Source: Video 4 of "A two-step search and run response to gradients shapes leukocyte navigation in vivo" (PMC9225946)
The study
The authors make small two-photon laser wounds in living, anaesthetised zebrafish larvae (3 days old), film neutrophils before and after, and ask how migrating cells read a newly encountered chemical gradient.

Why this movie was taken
It follows individual neutrophils in Tg(mpx:Lifeact-Ruby) larvae, whose neutrophils express Lifeact, a probe that binds actin filaments (shown in grey; brighter means more probe). Images are two-photon projections. Two parts play in sequence, introduced by title cards. A: ventral fin, with 30 nM LTB4 in the medium to make neutrophils enter the fin and move; one frame per 20 s; wound at 6:40 min. B: head, where neutrophils move without added LTB4; one frame per 30 s; wound at 5:00 min. The wound is outside the view; an angle mark shows its direction. White arrow: neutrophil to watch. Red and green arrows: Lifeact at the cell front and rear, respectively. Clock in min:s; it reads 15:30 in the last frame, which appears to belong to B. Scale bar 20 µm.

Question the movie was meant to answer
Do a neutrophil's speed, direction, shape and Lifeact distribution change after a nearby laser wound, and if so, when and how?

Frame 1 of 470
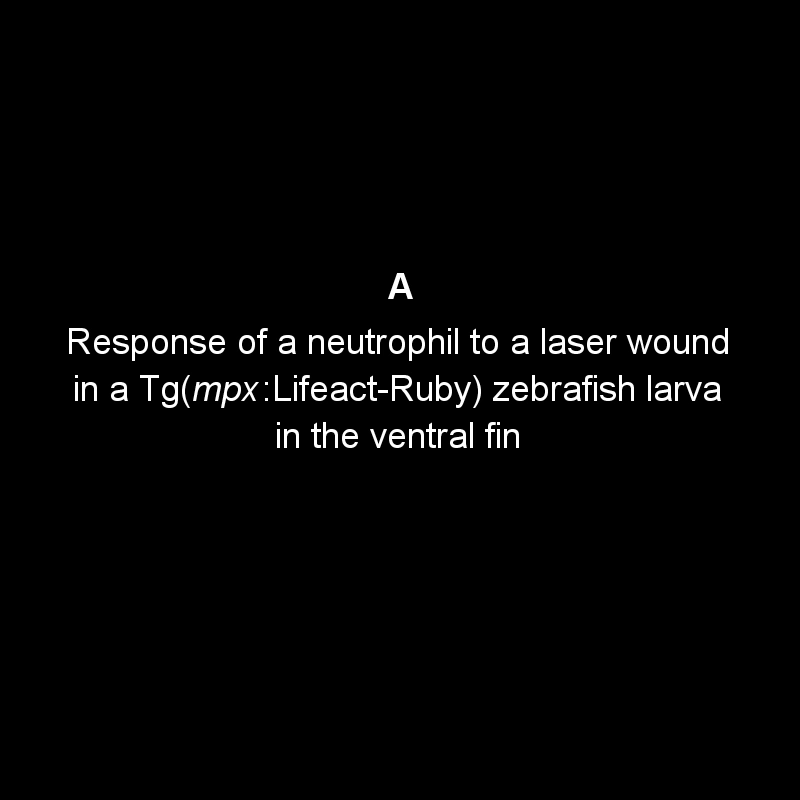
Neutrophils in a three-day-old zebrafish larva crawl through tissue by amoeboid migration. Work on neutrophils elsewhere shows that Rac-driven actin polymerisation pushes out the leading edge, while RhoA and myosin II contract the cortex at the rear, and that each module tends to suppress the other, keeping the cell polarised. Chemoattractant receptors bias this machinery, and wounds supply their ligands: damaged and swelling cells release signals that lead to attractants such as LTB4 and chemokines.

In the ventral fin, the neutrophils of part A are bathed in uniform LTB4, which draws them into the fin and makes them motile without, presumably, a lasting direction. The laser wound then imposes a local source on cells that are already polarised and moving. Such a cell could steer its existing front, or stop, dismantle its polarity and build a new front. Lifeact-Ruby, expressed from the neutrophil mpx promoter, should help distinguish these by showing where actin filaments gather, although it can under-report very dynamic actin at the leading edge and also reflects cell thickness.

This frame is only the title card for the fin sequence, so no neutrophil is visible and its pre-wound speed, shape and actin polarity remain to be established.

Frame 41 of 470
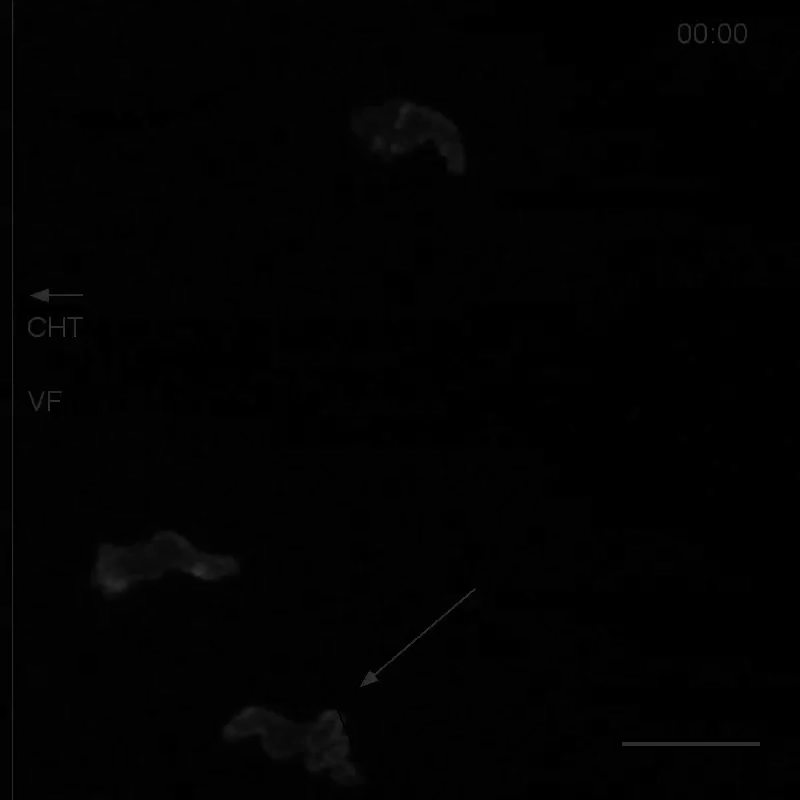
Three neutrophils have already left the caudal haematopoietic tissue (CHT), their likely source, and sit in the ventral fin before wounding, as expected if the added LTB4 recruited them. All are drawn out and irregular, roughly 20 µm long, rather than rounded, so their actin cortex is already active and shaping them unevenly.

Lifeact outlines the cell edges and gathers in patches. In the neutrophil to watch, it is strongest in a folded, lobed end away from the CHT, with a smoother arm extending toward the CHT. The neutrophil nearest the CHT has dense Lifeact at both ends. Either pattern could be a protruding front, a contracting rear, or simply overlapping folds in the projection, so one time point cannot assign front and rear.

The clock reads 00:00, so this is the baseline; speed and direction still need later frames. The dimness is the video fading in, not low actin.

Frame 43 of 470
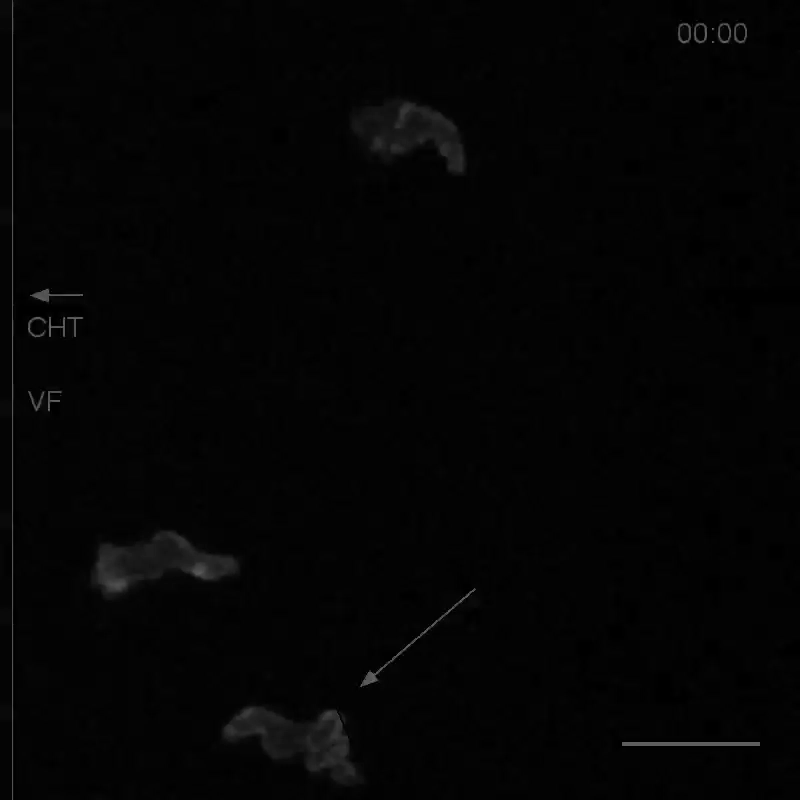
The neutrophils have not moved or changed shape, because the clock still reads 00:00 and this is the same biological instant as before. The overall rise in Lifeact signal is the video fading in, not actin assembly, and the pre-wound baseline stands.

The clearer view refines one detail. In the neutrophil nearest the CHT, Lifeact is concentrated in two compact patches: one at a corner of the broad end facing the CHT, the other at the base of the narrow opposite arm rather than at its tip. A broad end with a narrow opposite arm would fit a cell advancing toward the CHT and trailing a contracted rear, but that is a guess from shape alone. A patch at the arm's base could equally be a local cortical constriction or a thicker fold. Only displacement in later frames can settle which end leads.

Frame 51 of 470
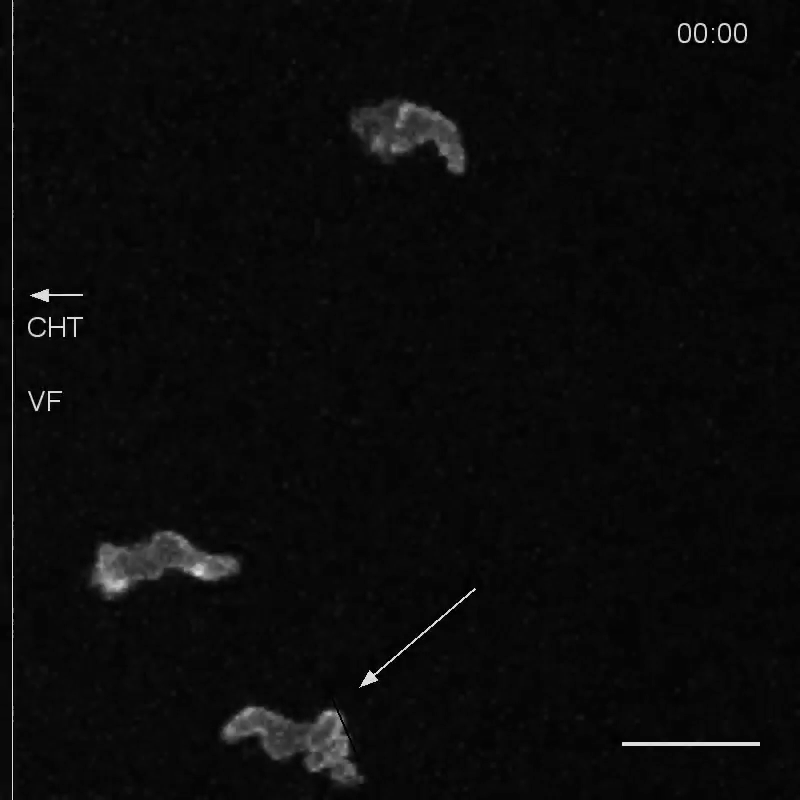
The neutrophils are still at the same pre-wound instant, with the clock at 00:00 and every outline unchanged, so the brighter Lifeact is the end of the fade-in and says nothing about actin assembly.

At full brightness, the neutrophil to watch looks less one-sided than I first described: Lifeact lines the rim of the arm toward the CHT almost as strongly as the lobed end, so its actin is mainly cortical, with no single dominant pole. The lobed end consists of several small rounded compartments, each rimmed by Lifeact around a dimmer centre. These could be competing protrusions, or the crumpled membrane of a retracting rear; the dim centres are probably cytoplasm, or nucleus in the cell body, with few filaments. The neutrophil nearest the CHT keeps its two dense patches, so the cells differ in actin organisation before any wound signal.

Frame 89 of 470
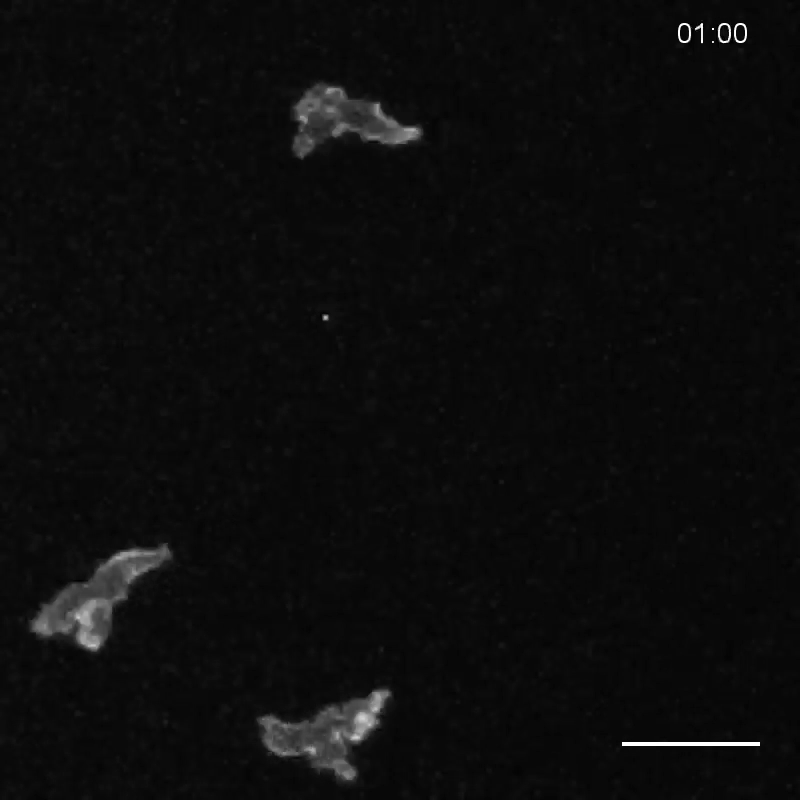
All three neutrophils are now clearly migrating before any wound, and they do not share a direction, as expected if uniform LTB4 drives motility without steering. In one minute, the two unmarked cells move roughly 8–10 µm toward the CHT, each led by its broad end and trailing a narrow tail. This supports my earlier front–rear guess for the cell nearest the CHT, whose front has now split into two lobes. One lobe is richer in Lifeact, and the patch at the tail's base is no longer distinct.

The neutrophil to watch moves the other way by about 5 µm: its CHT-facing arm withdraws while the lobed end sends out a Lifeact-rich extension. The small compartments therefore look more like competing protrusions than a crumpled rear. A second lobe has barely advanced, so one protrusion may be outcompeting the other, probably through local Rac-driven actin assembly, while myosin contraction pulls in the rear.

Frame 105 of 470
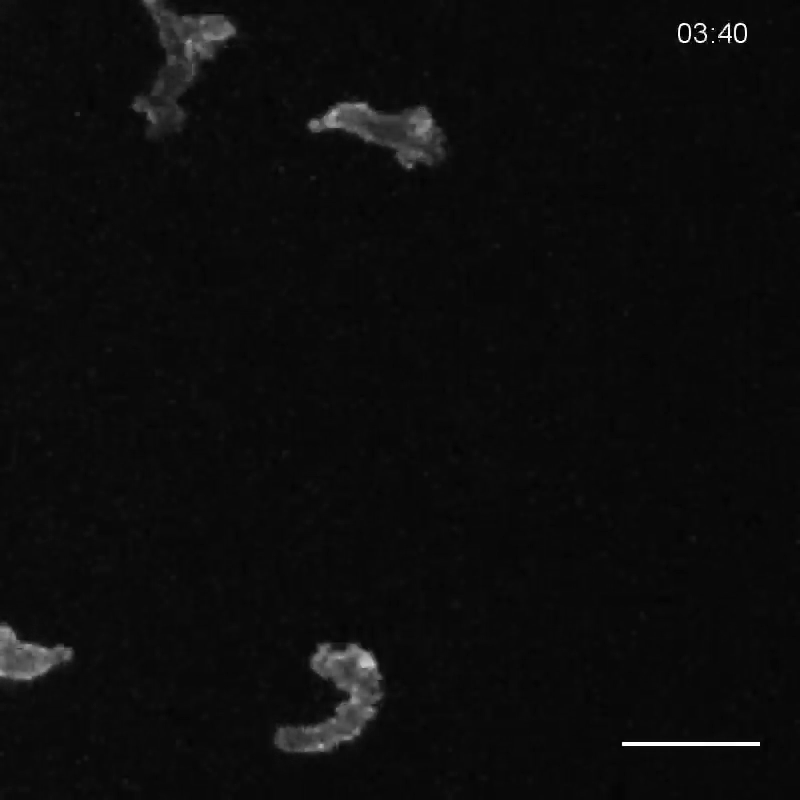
Before any wound, these neutrophils are already changing direction by two different routes. The unmarked cell that had been heading toward the CHT stalls by 02:20, shortens and rounds up, then puts out a protrusion from its former tail at 03:00. By 03:40 that end is broad and ruffled while the old front has narrowed, so the cell has reversed its polarity. Probably Rac-driven assembly collapsed at the old front, and the contractile rear weakened enough for protrusion to start there.

The neutrophil to watch instead steers: its Lifeact-rich front curls back in a hook while its smoother, low-Lifeact rear barely shifts, so it makes little net progress. The cell nearest the CHT is leaving the view; Lifeact briefly concentrates in its tail around 02:40 as the tail shortens, consistent with actomyosin contraction. A fourth, branched neutrophil has entered.

Uniform LTB4 therefore permits both spontaneous turning and reversal, so neither alone will prove a wound response later.

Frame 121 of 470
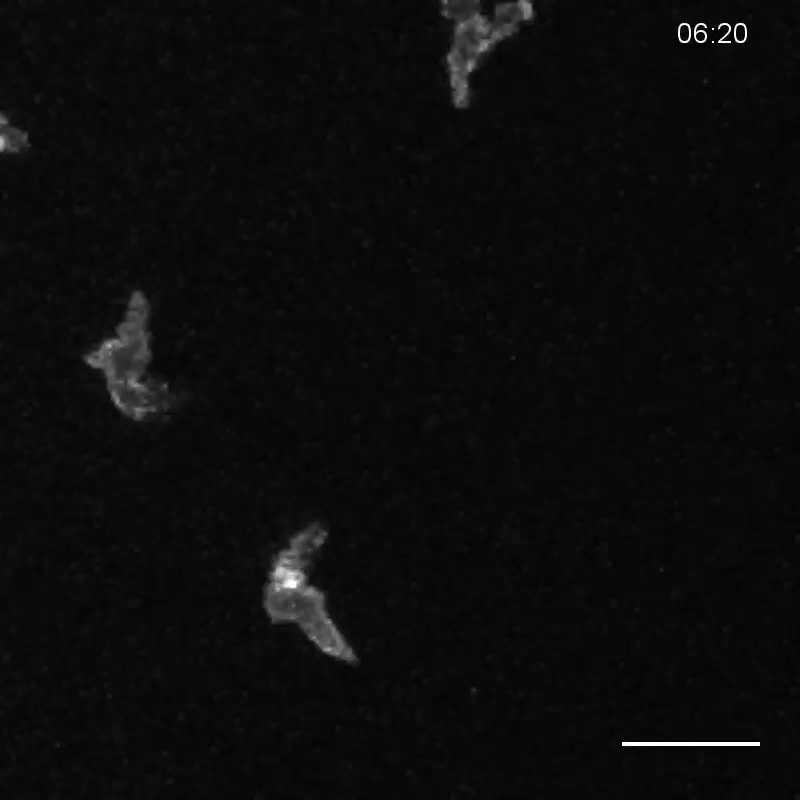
Still before the wound, the neutrophils steer by splitting the front and keeping one branch, and the neutrophil to watch pauses while it does so. From 03:40 to 05:40 its front gains only about 6 µm, rounding up and then budding several lobes by 05:00. One side lobe becomes Lifeact-rich, yet by 06:20 a single narrow extension leads in another direction. Front and rear have both advanced roughly 10 µm in 40 s, probably because one Rac-driven protrusion prevailed and myosin pulled the rear along. Lifeact now peaks in a band behind the tip, perhaps a local constriction or the remnant of a withdrawn lobe, so the brightest patch need not mark the leading edge.

The fourth neutrophil shows this too: its fan-shaped front is dimmer than its tail during much of a fast run, about 15 µm/min. It forks at 04:20, resolves to one front by 05:00, then curves. The reversed cell also turns and branches. Pausing, lobing and bursts are therefore baseline behaviour, not wound-specific.

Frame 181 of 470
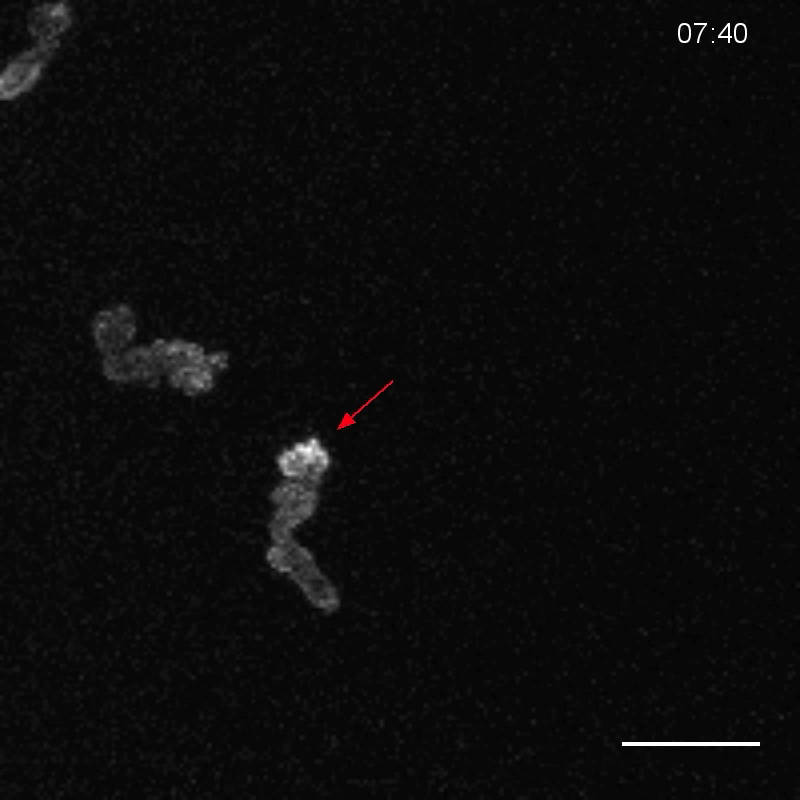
One minute after the wound, the neutrophil to watch has lost nearly all net progress without losing its front. Between 06:20 and 06:40 its front surged about 12 µm and its rear followed. By 07:00 the whole cell has instead shifted back about 2 µm with its shape nearly unchanged, while its neighbour shifts about 1 µm the same way, so tissue movement at wounding may contribute. From then on the rear stays about 3 µm behind its 06:40 position and the front regains its ground, ending only 1 µm ahead, so the cell is longer and beaded. Lifeact shifts from the mid-cell band to the front from 07:00, and by 07:40 forms a compact, lobed cap there (red arrow), about twice as bright as the rear. Actin filaments have probably become dense at the front while driving little protrusion, although a thicker, rounded tip could contribute.

The wound lies roughly ahead, so the cell is not stopping to turn around. A sudden rise in wound attractants could activate receptors around the cell and override its steering, but mechanical disturbance is also possible. The neighbouring neutrophil gains only about 2 µm in the same minute, well below its earlier run, and its front breaks into small lobes. Spontaneous stalls and Lifeact-rich fronts occurred earlier, but two running cells stalling together makes a wound response more likely.

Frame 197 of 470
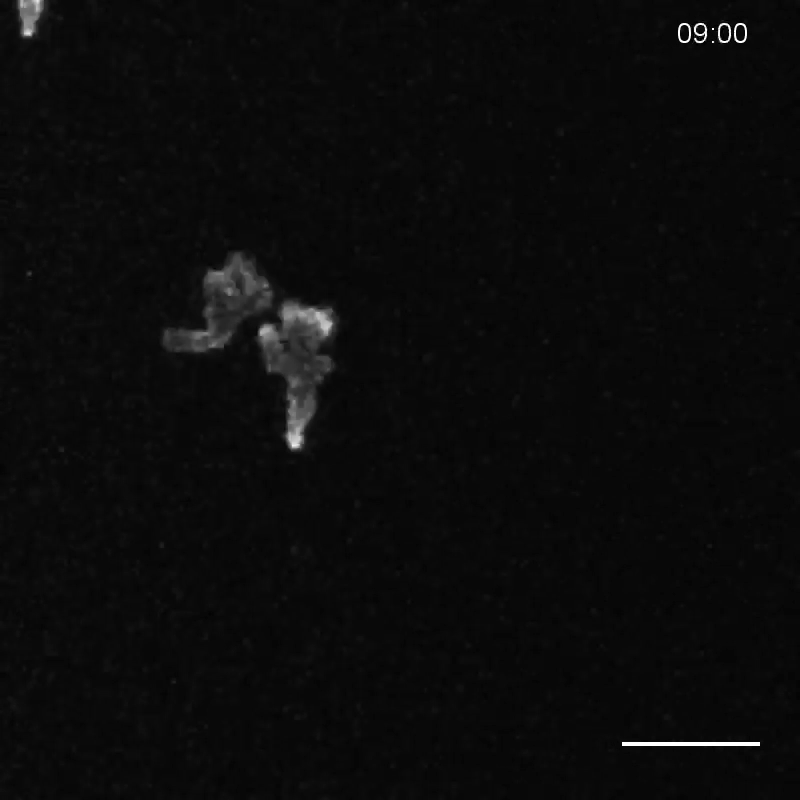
The neutrophils have come out of the stall and are now running the same way, roughly toward the wound. The neutrophil to watch resumes by 08:00, so its pause lasted only about a minute. It keeps its existing front, which gains about 20 µm by 09:00 (roughly 15 µm/min). That is no faster than the briefest baseline bursts, but the cell body holds 15–20 µm/min for over a minute, whereas it averaged about 4 µm/min over its first six minutes. The cell first stretches to about 32 µm by 08:20 as the front leaves the rear behind. The Lifeact cap loosens: by 08:00 a new protrusion extends beyond a Lifeact-rich band, and by 08:20 the front is broad, with Lifeact along its flanks. The rear then catches up, moving about 14 µm in the last 40 s, with Lifeact dense at its narrowed tip. This suggests myosin II is contracting the tail while the front spreads into lobes.

The neighbour steers instead. Its narrow tip barely advances until 08:20, then a broad front forms at nearly a right angle and the old tail follows. A third cell is leaving that way too. Shared heading across cells, unlike the scattered baseline, points to a directional wound cue. The neighbour's turn is the stronger evidence, because the marked cell was already surging this way just before the wound.

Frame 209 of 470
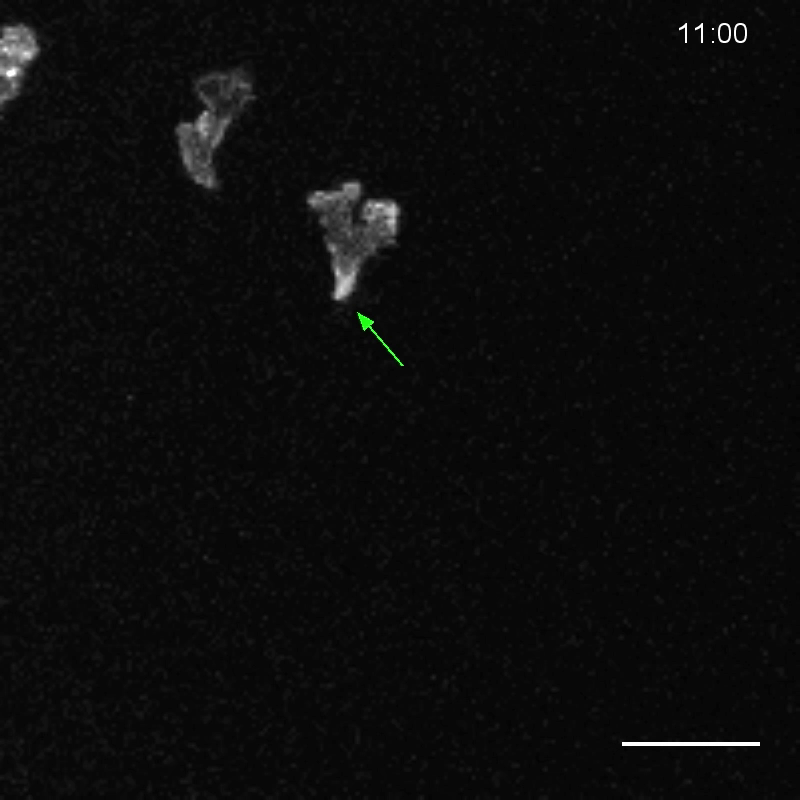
The neutrophils keep running roughly toward the wound, and they correct their course by choosing among front branches rather than by reversing. In the neutrophil to watch, the front splits into two lobes by 09:40. The rounder, Lifeact-richer lobe then extends and becomes the front, while the other shrinks to a stub beside the rear. This choice veers the cell off course, but by 10:20 the new front has bent back toward the wound. It forks again by 11:00.

The rear covers about 23 µm in two minutes, faster than the front, so the cell shortens. It moves in steps, with a 7 µm jump by 09:40, a near stall, then another jump by 11:00. Lifeact is dense at the tail tip around those jumps (green arrow) and less so during the stall, which fits intermittent actomyosin contraction, although tapering could also concentrate the probe.

The neighbour likewise has a dim, fanning front and a brighter tail for much of its run. Together they suggest the post-stall front cap was transient, and that ordinary front–rear organisation now serves a directed run. The neutrophil to watch averages about 11 µm/min over these two minutes, still well above its own slow baseline, whereas the neighbour, mostly at 12–18 µm/min, has only regained the speed it had before the wound.

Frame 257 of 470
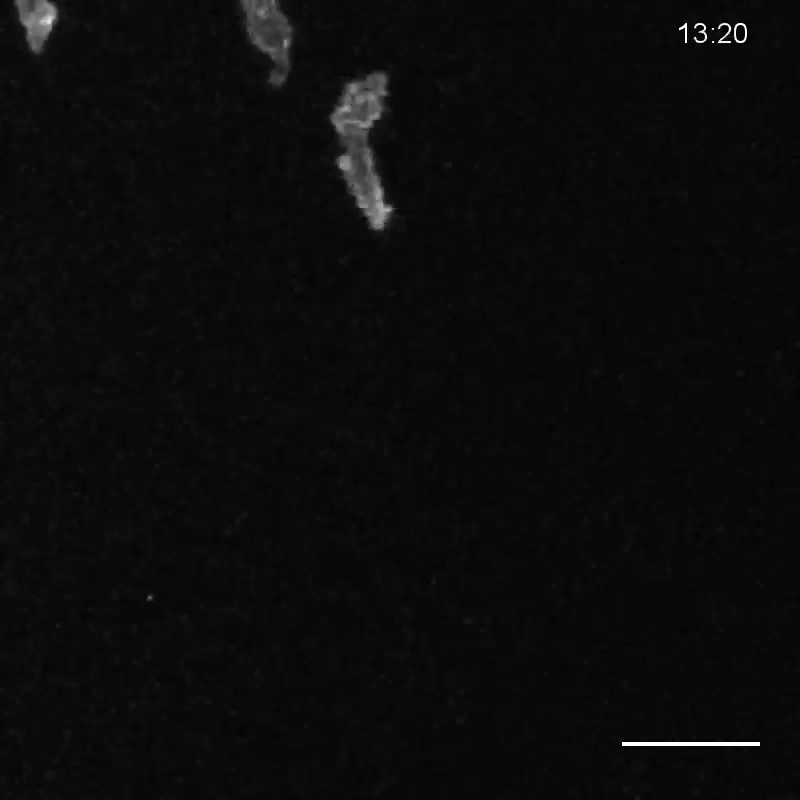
The neutrophils keep migrating toward the wound more than six minutes after it, and the neutrophil to watch steers by discarding two side lobes in turn. In the fork of 11:00, the Lifeact-richer lobe loses: by 11:20 it is a thin, Lifeact-dense spur beside the tail, while the other lobe leads, so actin density again does not predict the winner. By 12:00 the front has forked again, sending a second, broader lobe to the same side. By 12:40 the cell has moved past this lobe, which now forms another Lifeact-rich spur at the tail. By 13:20 it is almost absorbed, and the cell is a single column about 22 µm long with a broad, ruffled front. Front and rear each advance at roughly 5–7 µm/min, slower than the earlier run.

Probably attractant signalling favoured Rac activity in the better-placed lobes while contractility withdrew their rivals into the rear. Lifeact marks the tail tip at 12:00 and the shrinking spur at 12:40, then becomes more evenly cortical by 13:20, fitting rear contraction that comes and goes. The neighbour's rear moves similarly, at about 8 µm/min, as its front leaves the view, which supports a shared, lasting directional cue.

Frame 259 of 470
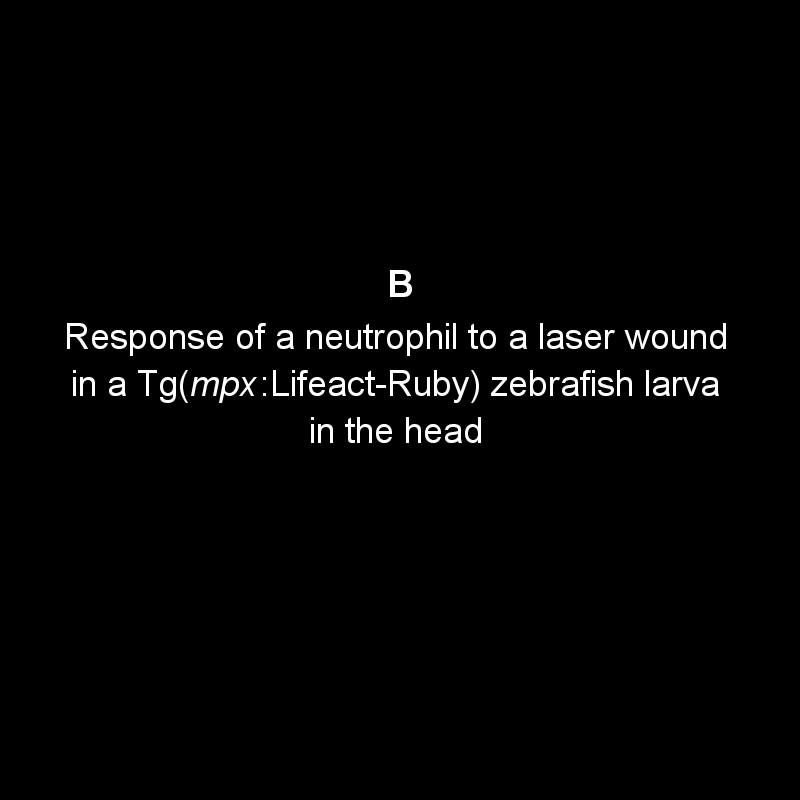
The fin neutrophils' record ends at 13:20 with cells still heading roughly toward the wound, and this title card moves to a different population: neutrophils in the head, which patrol without added LTB4. No cell is visible yet, so nothing new is shown about speed, polarity or actin.

The change of tissue tests the fin result. There, a stall of about a minute with dense Lifeact at a retained front came before a directed run, but uniform LTB4 may have primed the cells or partly occupied and desensitised their LTB4 receptors, altering how they read a wound gradient. Head neutrophils probably move on endogenous cues through tissue with a different geometry. If a similar pause and frontal Lifeact gathering follow the wound at 5:00, added LTB4 is not required for them. With one frame per 30 s, a minute-long pause would span only two or three frames, so the pre-wound baseline will again matter.

